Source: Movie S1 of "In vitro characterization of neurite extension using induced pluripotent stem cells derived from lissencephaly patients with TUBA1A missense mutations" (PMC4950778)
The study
The authors make induced pluripotent stem cells (iPSCs) from two patients with lissencephaly (smooth brain) carrying TUBA1A (alpha tubulin) mutations, turn them into neural progenitor cells grown as floating neurospheres, and compare their differentiation in culture with that of control cells.

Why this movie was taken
It shows control cells cultured without added glia, for comparison with a companion movie in which a human glial cell line is added. The cells come from the control iPSC line 201B7 (healthy adult donor, no patient mutation). The neural progenitors carry EGFP (green) under the general CAG promoter, so green marks these cells and their descendants whatever their type. Neurospheres are plated on a Matrigel-coated surface in differentiation medium. Single panel, time-lapse fluorescence, one frame every 4 h; the printed clock runs from day 0, 0:00 to day 13, 16:00. Scale bar 300 µm.

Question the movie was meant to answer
What do the cells of a plated neurosphere do over about two weeks when no glial cells are added, and how are the cells and their processes arranged over time?

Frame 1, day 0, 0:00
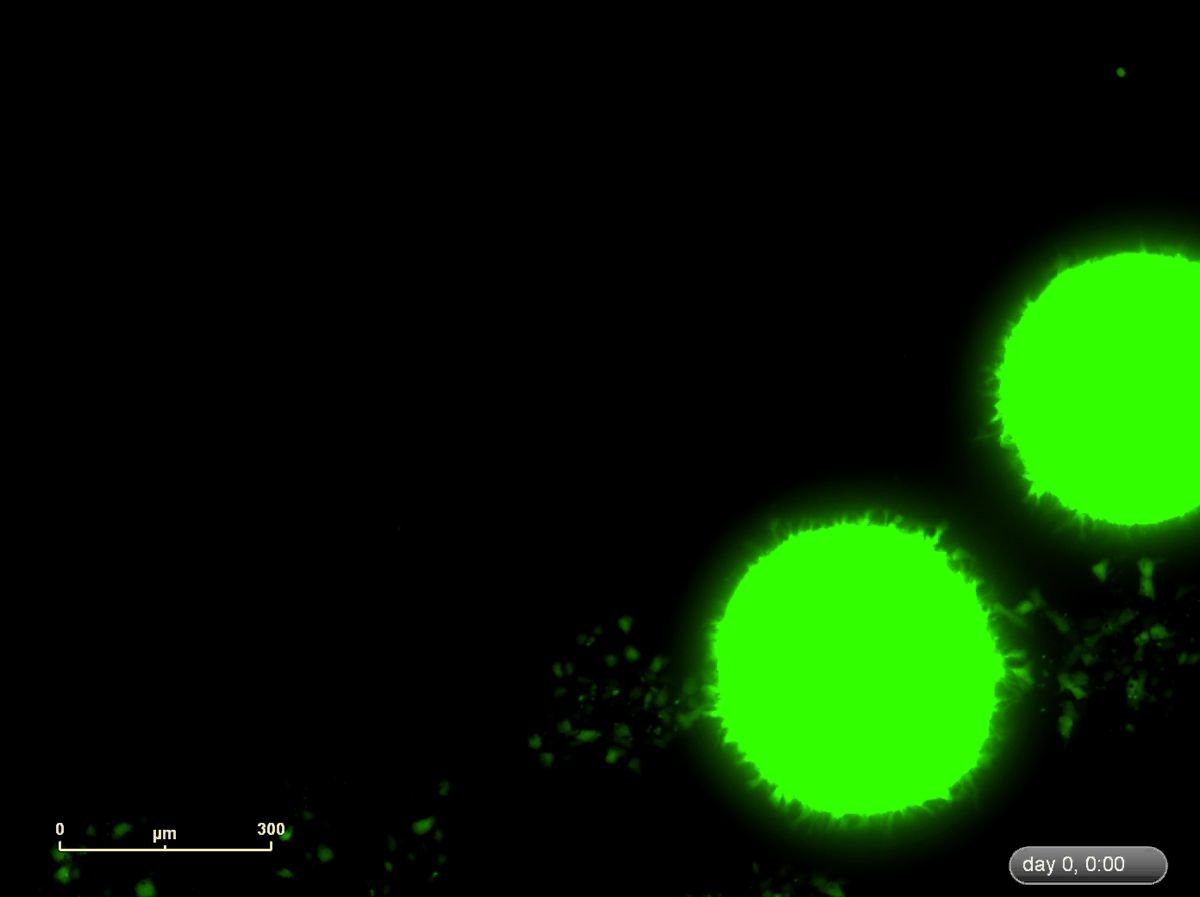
Two neurospheres, balls of human neural progenitors each roughly 400 µm across, have settled on Matrigel in differentiation medium. Every progenitor and descendant carries CAG-driven EGFP, so the signal reports lineage and shape but cannot separate neurons from glia. In cultures like this, progenitors bind the laminin-rich matrix through integrins. Cells at the rim flatten and crawl outward while differentiating neurons extend microtubule-filled neurites, which depend on alpha tubulins such as TUBA1A. Radial-glia-like cells often supply the tracks for migrating neurons. These control cells have normal TUBA1A and no added glia, so the movie asks how far they can spread and organise their processes using only the support they make themselves.

At the start of the clock the spheres are still compact and round, but they are already attaching. Short spiky protrusions, mostly a few tens of micrometres or less, fringe their edges, probably the leading processes of rim cells probing the matrix, with no long neurites yet. Dimmer single cells lie in patches beside and between the spheres; they may have been shed at plating or come from small broken aggregates, and most are rounded or only briefly extended. The sphere interiors are saturated, so their internal arrangement cannot be read.

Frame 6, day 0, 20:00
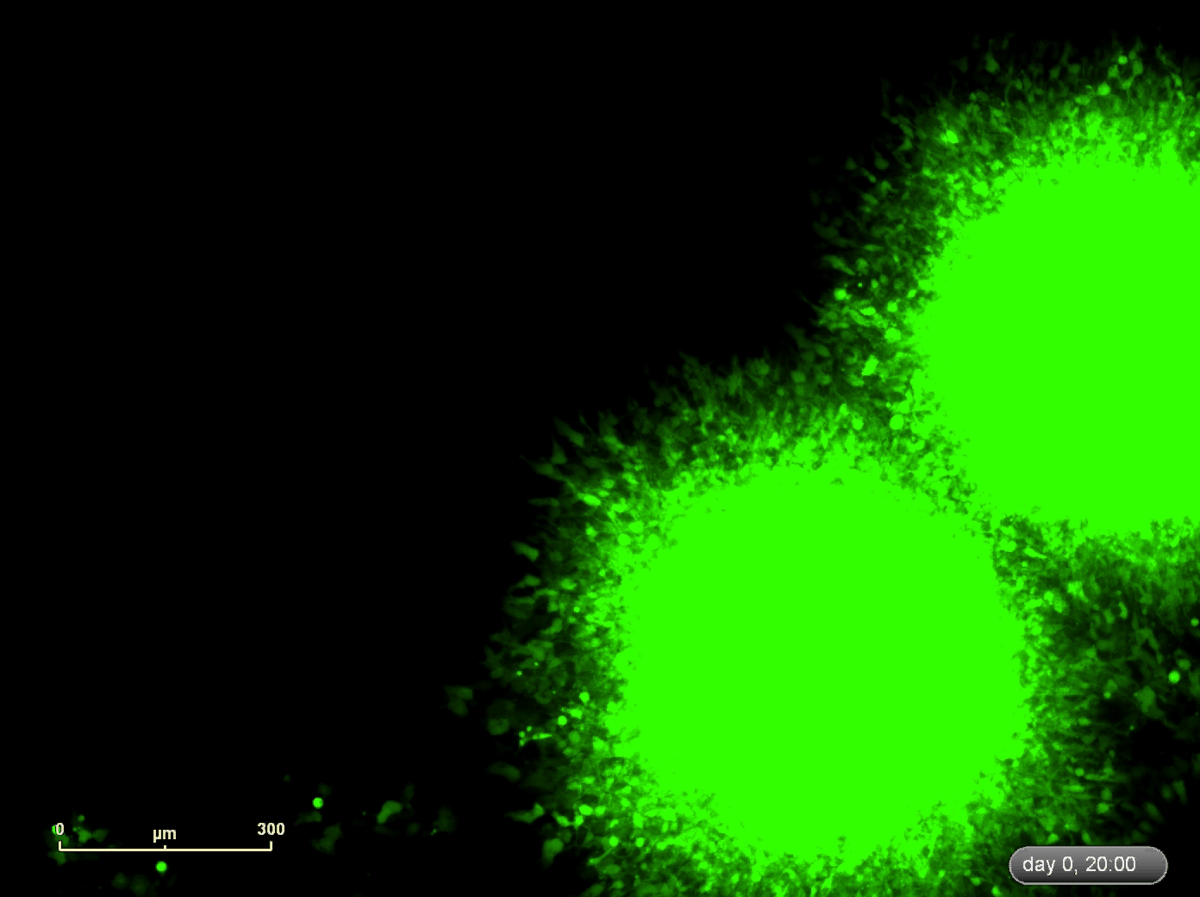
The neurospheres are collapsing outward into flat, spreading colonies as rim cells emigrate onto the Matrigel. The spiky fringe lengthens radially over the first 8 hours, then separate cell bodies appear within it from about 12 hours, so protrusions lead and cell bodies follow. By 20 hours a crowded belt of short, mostly radially oriented cells surrounds each sphere. The front has advanced roughly 200-350 µm, about 10-18 µm per hour, fast enough to require migration and spreading. Division may contribute, but one day allows roughly one cell cycle, and saturation exaggerates the core's apparent growth.

Integrin traction on laminin probably pulls the sphere flat, while crowding directs cells toward free matrix. The two outgrowths have met, filling the gap between spheres and engulfing the nearby loose cells. Distant loose cells remain sparse, and some have rounded up, possibly dying or dividing. No long neurites yet extend beyond the front, so cell migration dominates this first day.

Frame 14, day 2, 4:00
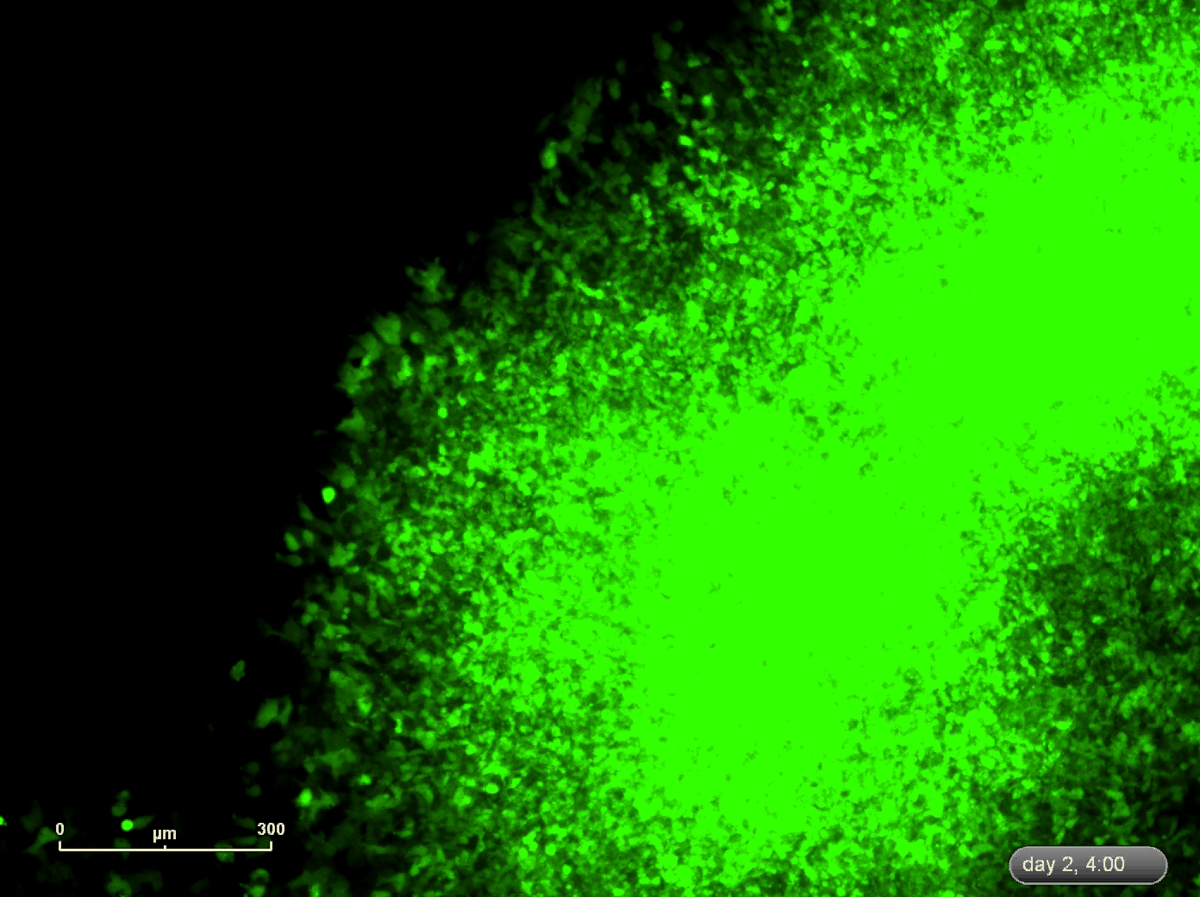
The two neurospheres are merging into one spreading sheet as their cores thin and supply cells to the outgrowth. The rounded cores persist through about day 1, 16:00, then lose their borders and join into a broad band with individual cells resolving at its margins, so flattening of the spheres lags behind rim emigration. The outer front advances about 300 µm in 32 h, roughly 9 µm per hour. It moves somewhat farther in the notch between the spheres, where two streams converge and straighten the edge.

The radial fringe has given way to a crowded, less aligned carpet, probably because neighbours now constrain cells behind the front. Many leading cells are broad and dim, as expected if they are thinly spread, while brighter, compact cells lie behind. These could be thicker progenitors or young neurons, but EGFP cannot distinguish them. Proliferation probably helps sustain density, though divisions cannot be followed at 4 h intervals. Long neurites are still not evident beyond the front.

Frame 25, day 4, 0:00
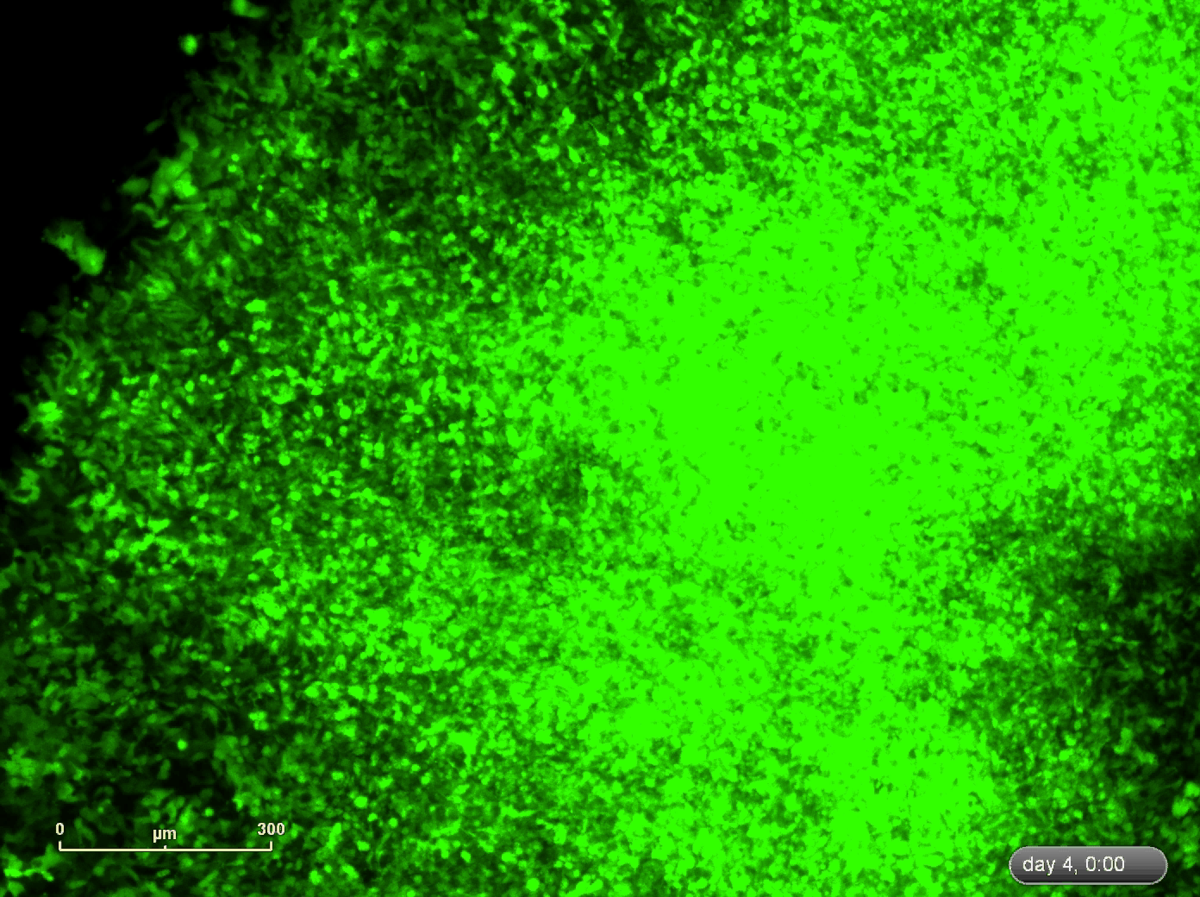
The colony keeps spreading at an undiminished pace while part of its core loosens, so the neurosphere cells are turning a thick mound into a broad carpet. The front moves roughly 400-500 µm in 44 h, about 9-11 µm per hour, and absorbs the scattered cells that lay ahead of it. The merged core breaks into a mosaic of resolvable cells, first in the lower sphere's former territory, leaving a saturated remnant where the two spheres joined.

The front stays cohesive: broad, faint cells and small clusters lead by only a few cell lengths, and none disperses far, perhaps because cell-cell adhesion restrains them. In the notch on the other side of the spheres, the carpet that had filled in by about day 2, 12:00 instead thins into a pocket. Spreading therefore does not fill every region evenly, and cells may already be leaving this spot or flattening there.

In the carpet, compact bright cells now sit across a dimmer, finely textured meshwork. This may be neuron-like cells over flat progenitors or radial-glia-like cells, which lead the outgrowth of human neurospheres on laminin in other work [PMC8915868], but EGFP cannot establish identity. Steady advance with continued coverage suggests proliferation supplements core emptying, though divisions are not resolved. Long neurites or bundles are still not distinguishable.

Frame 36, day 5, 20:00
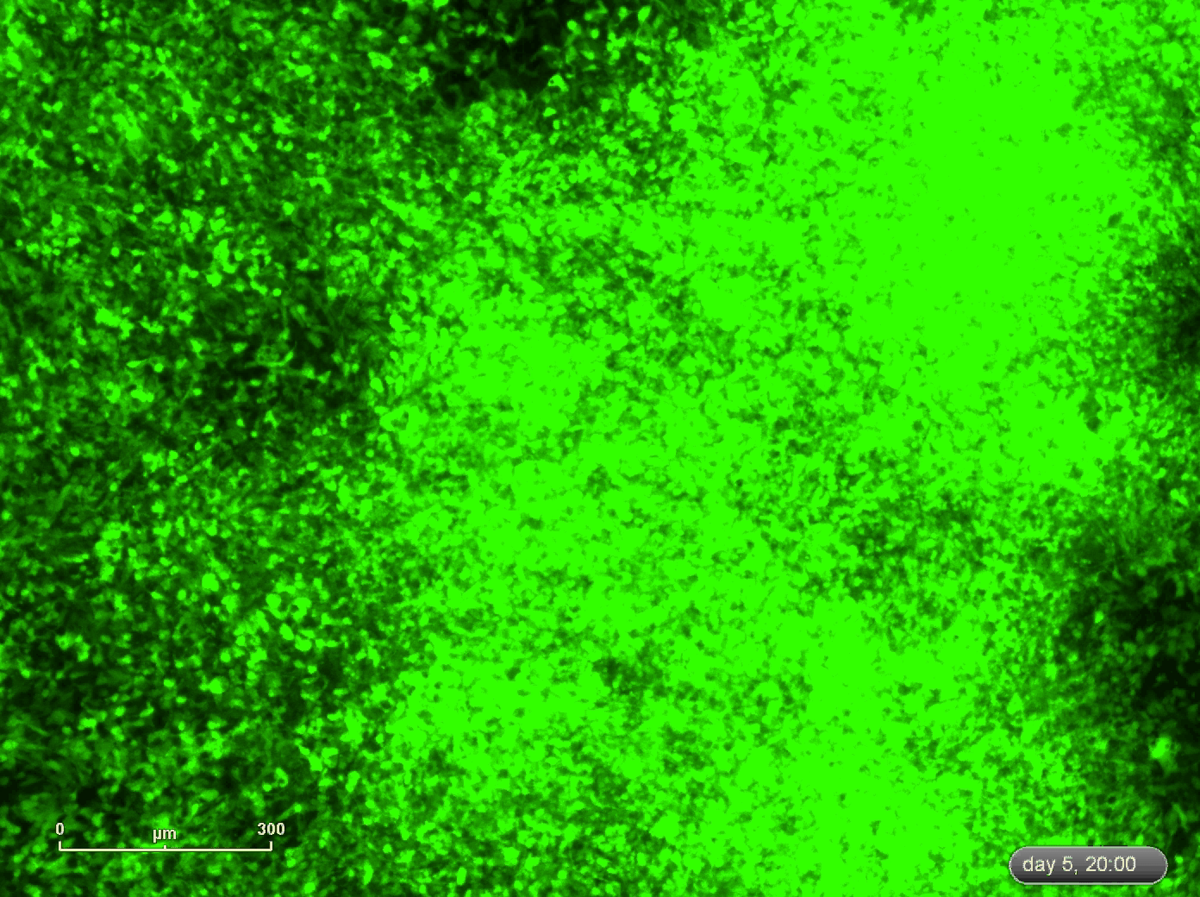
The colony finishes covering the visible Matrigel while its interior divides further into thick and thin territories. The front crosses its last roughly 300 µm and leaves view by about day 5, 8:00, averaging about 9-11 µm per hour, so its later progress cannot be followed.

Behind it, the saturated tissue broadens toward the former front, while the brightest mass shifts away from the junction of the two spheres. Cell redistribution could do this, with proliferation possibly adding cells.

The thin pocket in the notch between the original spheres persists, and after about day 5, 8:00 new thin zones join it. One opens beside the brightest mass, and another deepens in the carpet, where the dense sheet next to it gains an abrupt border by 20:00. Several such zones inside covered tissue suggest that the sheet is not simply emptying outward. Cell-cell adhesion and actomyosin tension are probably beginning to gather cells, though local loss or flattening could also contribute. Within the notch pocket, slender, elongated cells or short processes now show more clearly, but EGFP cannot identify them as neurites, and no long bundles are evident.

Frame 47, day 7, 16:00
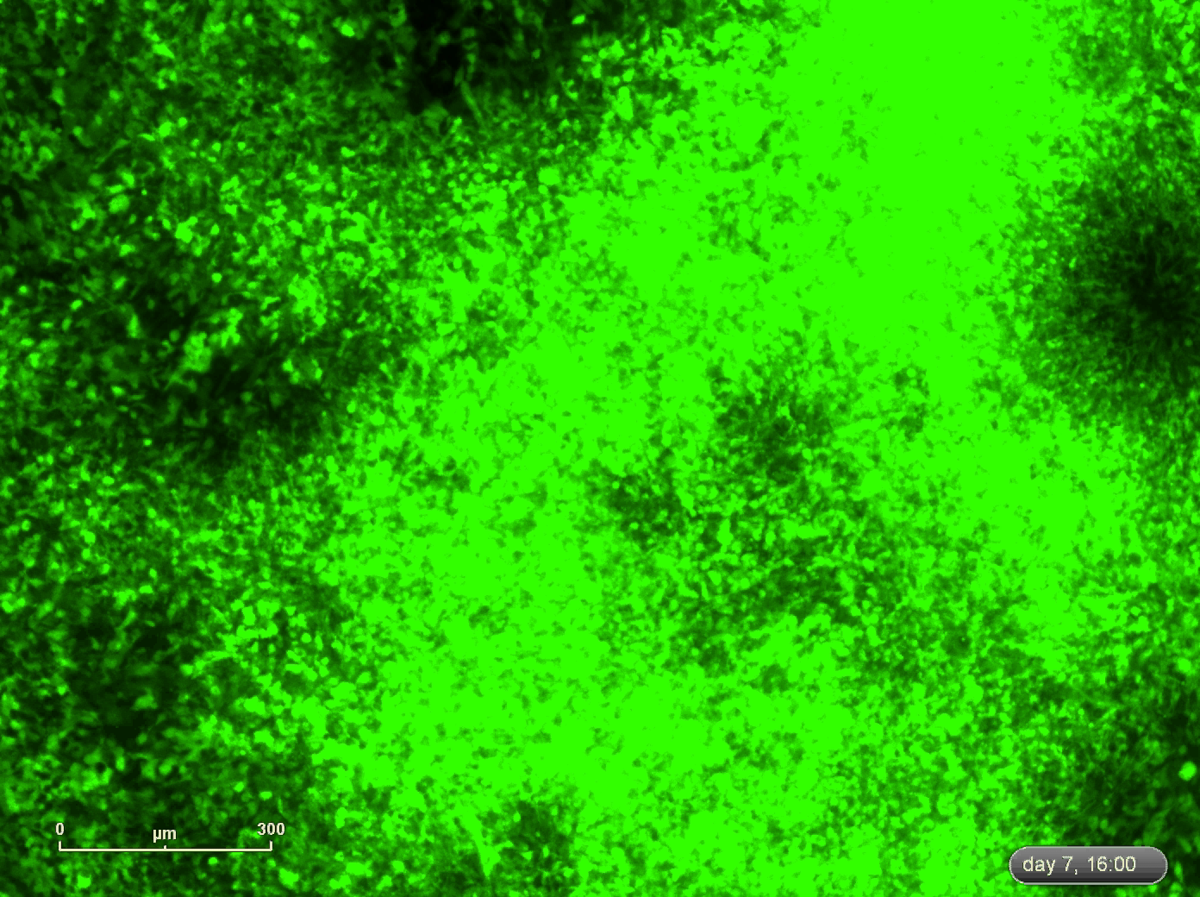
The continuous carpet is remodelling into thick ridges around thin basins, so cells are now mainly being redistributed within the colony. A loosened patch in the dense sheet widens from about day 6, 12:00 into an irregular thin area some 300 µm across by day 7, 0:00, and its thinnest part then shifts. Meanwhile, the thin zone beside the brightest mass expands by about 100 µm, mostly late in the interval. The dense tissue pushes a tongue past it and partly refills the neighbouring thin zone. This coordinated shifting and refilling argues against local cell death as the sole cause. Adhesion and actomyosin contraction probably gather cells into the ridges.

Around the expanded basin, fine short strands now point toward its centre, as if cells or processes align with tension or crawl along its slope. They could include neurites, but EGFP cannot tell. In the sparser carpet, further thin patches deepen around compact clusters. No long bundles yet link the clusters.

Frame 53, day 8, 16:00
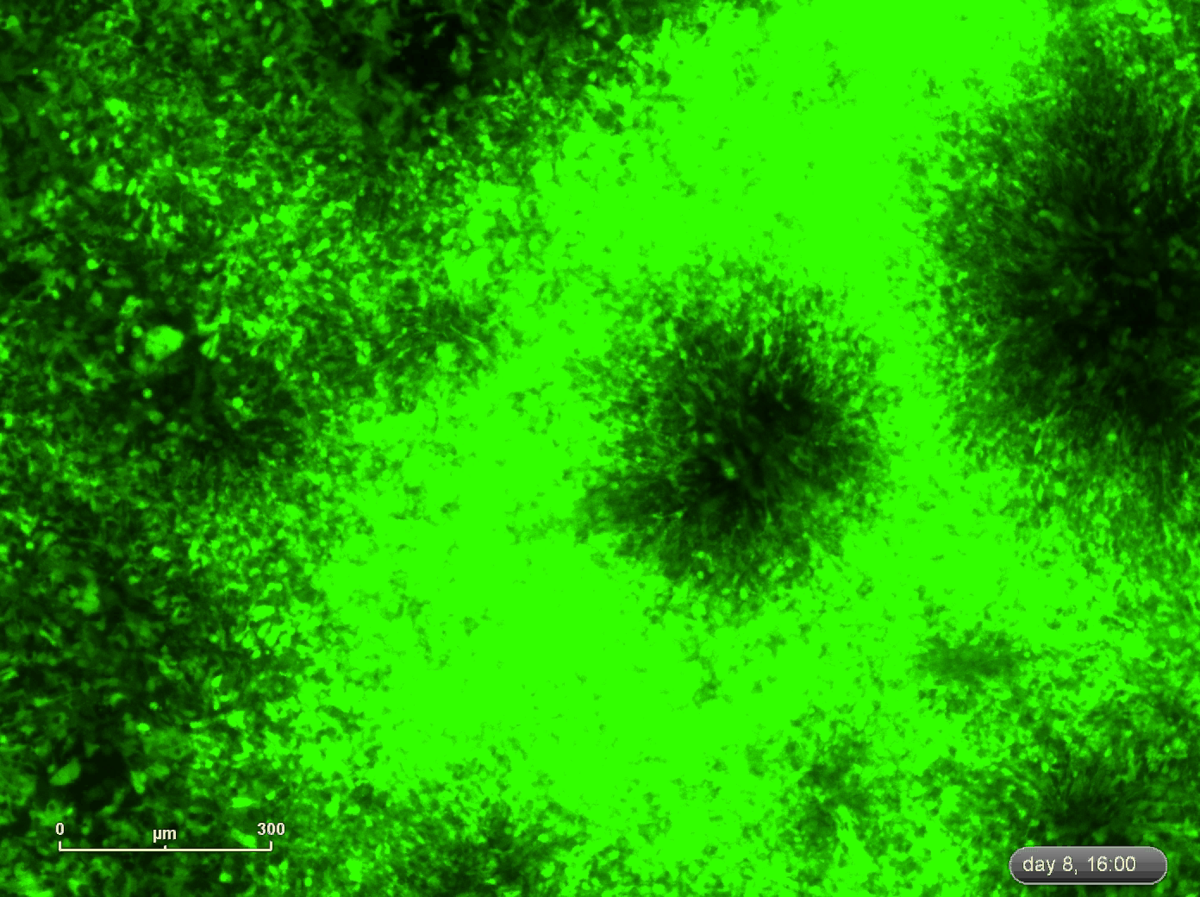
The dense sheet is opening from within as cells withdraw from a focal thin spot and pile into the surrounding ridge. Two small thin patches persist until about day 8, 0:00. The larger then expands from roughly 150 to 400 µm across in 16 h and absorbs its neighbour, its edge retreating about 8 µm per hour, a pace compatible with cell migration or tissue retraction. Meanwhile, the loosened tissue beside it refills and the surrounding sheet thickens, supporting redistribution over death alone.

The neighbouring basin's edge also retreats by about 120 µm, squeezing the ridge between them to roughly 100 µm. Around both basins, strands and elongated cells radiate from the centre, strengthening the case for alignment under tension or outward migration. Probably, actomyosin contraction and cell-cell adhesion overcome attachment to Matrigel, much as a sheet dewets. Isolated cells remain on the basin floors, so clearance is incomplete. The short strands may include neurites or radial-glia-like processes, but EGFP cannot distinguish them.

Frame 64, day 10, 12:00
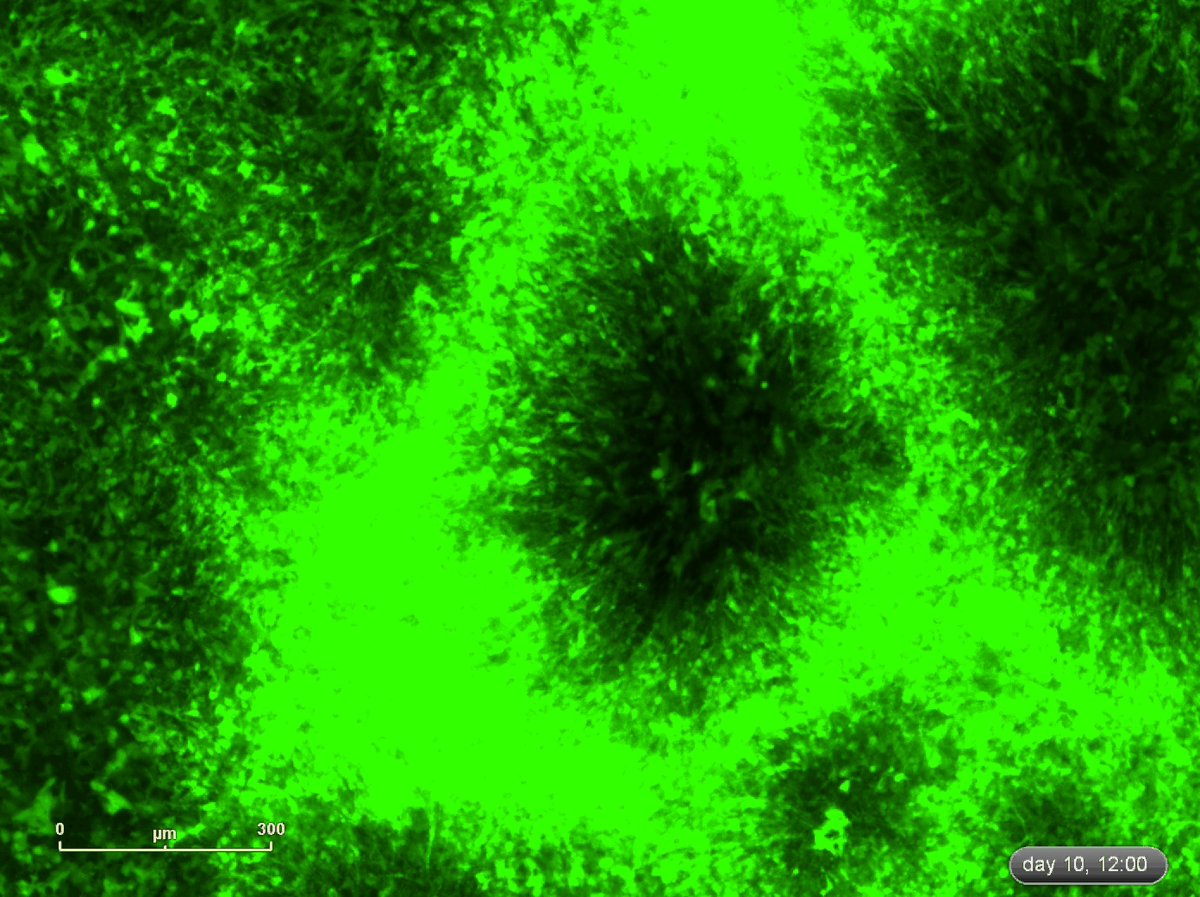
The colony keeps concentrating its cells into thick ridges around widening basins, but more slowly. The central basin grows from roughly 400 µm across to about 600 by 700 µm, its edge retreating only about 2-4 µm per hour. The dense sheet beside it pushes about 100 µm into the thinner carpet, so displaced cells probably move outward as well as piling up. The ridge facing the neighbouring basin shifts and loosens into separate cells, suggesting that both sides draw on it.

A new basin opens around an elongated cell or small cluster that rounds up by about day 9, 16:00, while a thin patch nearby refills. Clearing therefore remains local and partly reversible.

Radially aligned cells and strands now line most of the central basin, consistent with tension or guided migration. In the thinning carpet, finer, straighter strands reach roughly 100-150 µm. These are the best neurite candidates so far, though glia-like processes or aligned cells remain possible with EGFP alone.

